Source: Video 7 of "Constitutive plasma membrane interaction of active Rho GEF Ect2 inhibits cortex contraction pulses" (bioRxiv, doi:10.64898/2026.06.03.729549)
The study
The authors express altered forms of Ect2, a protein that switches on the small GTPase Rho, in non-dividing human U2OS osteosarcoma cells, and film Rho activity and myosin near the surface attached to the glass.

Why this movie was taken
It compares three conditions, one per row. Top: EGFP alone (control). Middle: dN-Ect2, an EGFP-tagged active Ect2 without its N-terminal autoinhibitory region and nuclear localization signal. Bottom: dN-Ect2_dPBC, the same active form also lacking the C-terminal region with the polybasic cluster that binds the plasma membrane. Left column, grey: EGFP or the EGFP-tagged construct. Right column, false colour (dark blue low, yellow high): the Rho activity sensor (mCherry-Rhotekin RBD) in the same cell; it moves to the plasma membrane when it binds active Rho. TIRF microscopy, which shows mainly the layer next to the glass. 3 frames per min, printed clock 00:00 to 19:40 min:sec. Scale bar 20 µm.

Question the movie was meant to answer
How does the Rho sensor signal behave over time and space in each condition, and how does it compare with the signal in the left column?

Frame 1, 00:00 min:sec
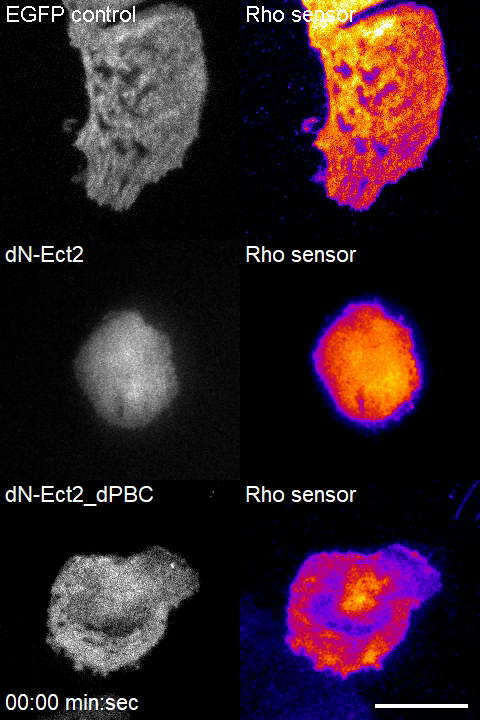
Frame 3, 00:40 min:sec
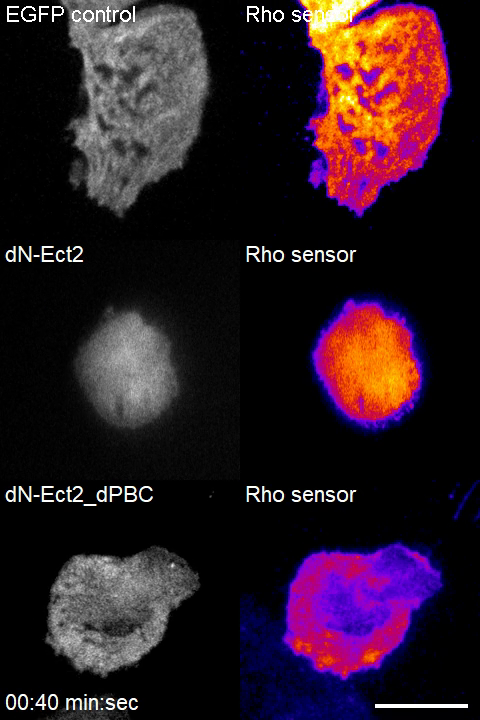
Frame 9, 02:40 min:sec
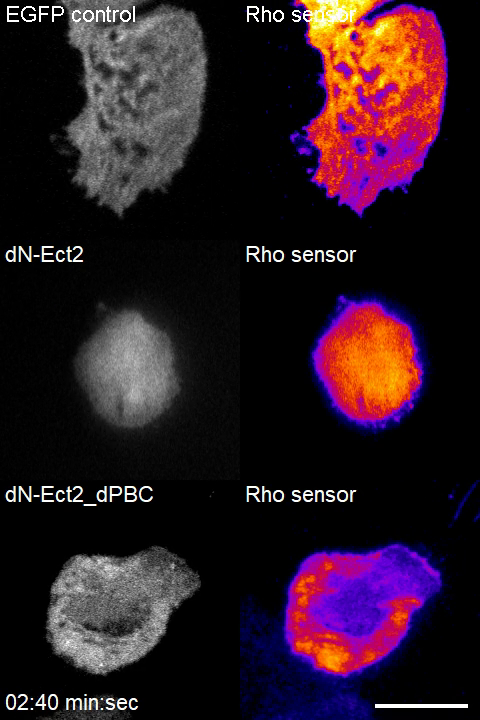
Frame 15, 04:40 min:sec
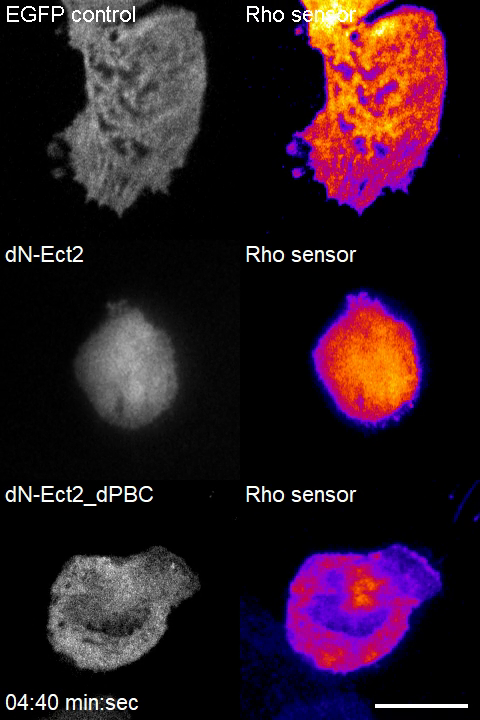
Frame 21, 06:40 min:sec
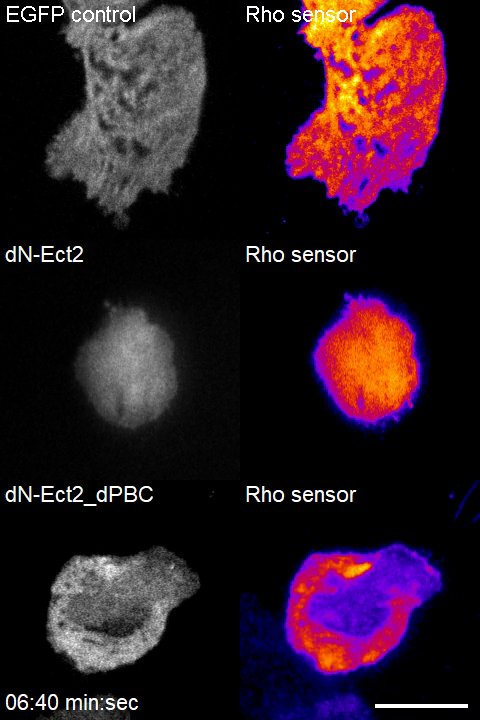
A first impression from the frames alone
An Ect2 form lacking its membrane-binding region supports repeated Rho pulses, with the construct rising weakly in step. Seen: the central sensor patch goes on and off many times (on at 00:00, 02:00, 03:20, 04:40, 06:00, 07:20, 09:00; off at 00:40, 02:40, 03:40), mostly 60–100 s apart, in nearly the same place. The construct brightens there more weakly and broadly within about one frame. Established: active RhoA can bind the Ect2 PH domain, and slow myosin-linked inhibition ends Rho pulses in U2OS cells. Inference: active Rho may itself bring Ect2 to the cortex when the polybasic anchor is missing, so each pulse recruits and then loses its own activator. This is less expected than simple loss of activity.

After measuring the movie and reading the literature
Unanchored Ect2 pulses together with Rho
In one cell with an active form of the Rho switch Ect2 that lacks its membrane anchor, Rho activity at the centre flashes on and off about every 80 seconds and the Ect2 signal rises and falls with it, as the source paper already plots and explains for this same cell.

Ect2 switches on Rho. In 1 of 1 cell filmed with an active Ect2 lacking its lipid-binding tail, Rho activity pulses in one fixed central patch of the attached surface. The observation holds: 13 sensor pulses after the initial high state, a median of 80 s apart, with a construct peak within one frame of all 13 (11 of 13 at a stricter threshold). The traces correlate at r = 0.96, against at most 0.50 when shifted in time. The construct swing is weaker (3.4 % against 18 %) but not broader than the sensor's (839 against 984 px).

The interpretation is only partly supported by the film. What the film lacks comes first: there is no membrane marker, no exchange-dead form, no myosin inhibitor. A green rise in TIRF can mean membrane binding, or cortex moving closer to the glass. I tested the second with the EGFP cell. At Rho events of 10-20 %, EGFP rose as much as the construct at first (1.9 against 2.1 %). Leaving out moving edges lowered the EGFP response to 0.04-0.09 of the sensor's, against about 0.15 in the dPBC cell. Thus the construct responds more than a soluble protein would, but by two- to fourfold, and the channels also covary elsewhere in the cell (r 0.41-0.70). Other artefacts are less likely: the outline does not follow the pulses, and bleed-through is contradicted by membrane-bound Ect2 in Movie 5, where green falls as the sensor rises. There the known Rho-recruited activator GEF-H1 gave r = 0.97, membrane-bound Ect2 0.10-0.28, one cell each.

Recruitment by active Rho is still the best reading (about 0.75), mainly through the paper: mutating the Rho-binding site removes the high pulse frequency (Fig. 4B). Rho binding is thereby shown to be needed for pulses. That the visible green rise is recruitment, and that each pulse is ended by myosin or loses its own activator, is inference, by analogy with GEF-H1 in the same cell line.

None of it is new. Figure 4G is this cell, Figure 4H plots these two traces in phase, Figure 4I draws this loop, and the text calls them 'nearly perfectly in sync' through mutual recruitment. One of the reader's proposed tests, the Rho-binding mutant, is already done. I found the exchange-dead unanchored form, a membrane marker and myosin inhibition nowhere in the figures or passages read.

A side remark: at the lower rim the construct rises some minutes before the sensor jumps. It is one event, partly shared with the upper cell, and should not be built on.

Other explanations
1) Local movement of the cell base towards the glass, as main cause of the green rise: about 0.2. For: no marker in the cell; both channels correlate elsewhere in it (r 0.41-0.70); EGFP shows a small rise with the sensor (ratio 0.04-0.09). Against: dPBC ratio about 0.15; green change restricted to the sensor patch, outline constant; the paper's own EGFP trace is flat during a Rho rise of about 20 % (Fig. 4D). 
2) Sensor bleed-through into green: about 0.03. Against: in the dN-Ect2 cell of Movie 5 green falls while the sensor rises; separate lasers and filters. 
3) Endogenous Lbc GEFs make the pulses and Ect2-dPBC is a passenger recruited by Rho: about 0.15, a variant of the main explanation, since recruitment is still by Rho. Against: more pulses than control, lost with the Rho-binding mutant (Fig. 4B). Decisive test, exchange-dead dPBC, not shown. 
4) Chance, splice, saturation: rejected.

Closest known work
Nearest is the source preprint itself (passages and all figures opened): same cell, same two traces, same explanation; nothing in this finding is left as new. 
PMC7710677, Kamps 2020 (passages opened): active Rho recruits GEF-H1 by its PH domain, with delayed myosin inhibition, in U2OS; same logic, other GEF. 
PMC9206115 (passages opened): Ect2 positive feedback with RGA-3/4 and F-actin in frog and starfish; other cells, other inhibitor. 
PMC5177604 (passages opened): Ect2 PH and PBC bring it to the membrane for cytokinesis; no pulses in what I read. 
PMC5988292 (passages opened): Lbc PH domains bind active Rho; not Ect2. 
Graessl 2017 and Chen 2020 are known here only as cited by the source; not opened.

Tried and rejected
Outline as common cause: first area measure r 0.82 used a threshold that the pulsing patch itself crosses; the filled outline gives -0.03. Whole-cell brightness: r with pulses 0.25 outside the patch; subtracting it leaves 0.96. Matched-size events in EGFP: at first equal to dPBC (1.9 against 2.1 %); reduced to 0.5-1.1 % when moving edges are left out, which weakens but does not remove the height rival. The dPBC part of a check leaves out the central patch, because the patch falls below the mask threshold between pulses, so the dPBC value is taken from a check. Box statistics for the dPBC row in a check rest on 3 boxes and are not used. The sensor-positive neighbour was too dim for a control. First script crashed, rerun in a check.

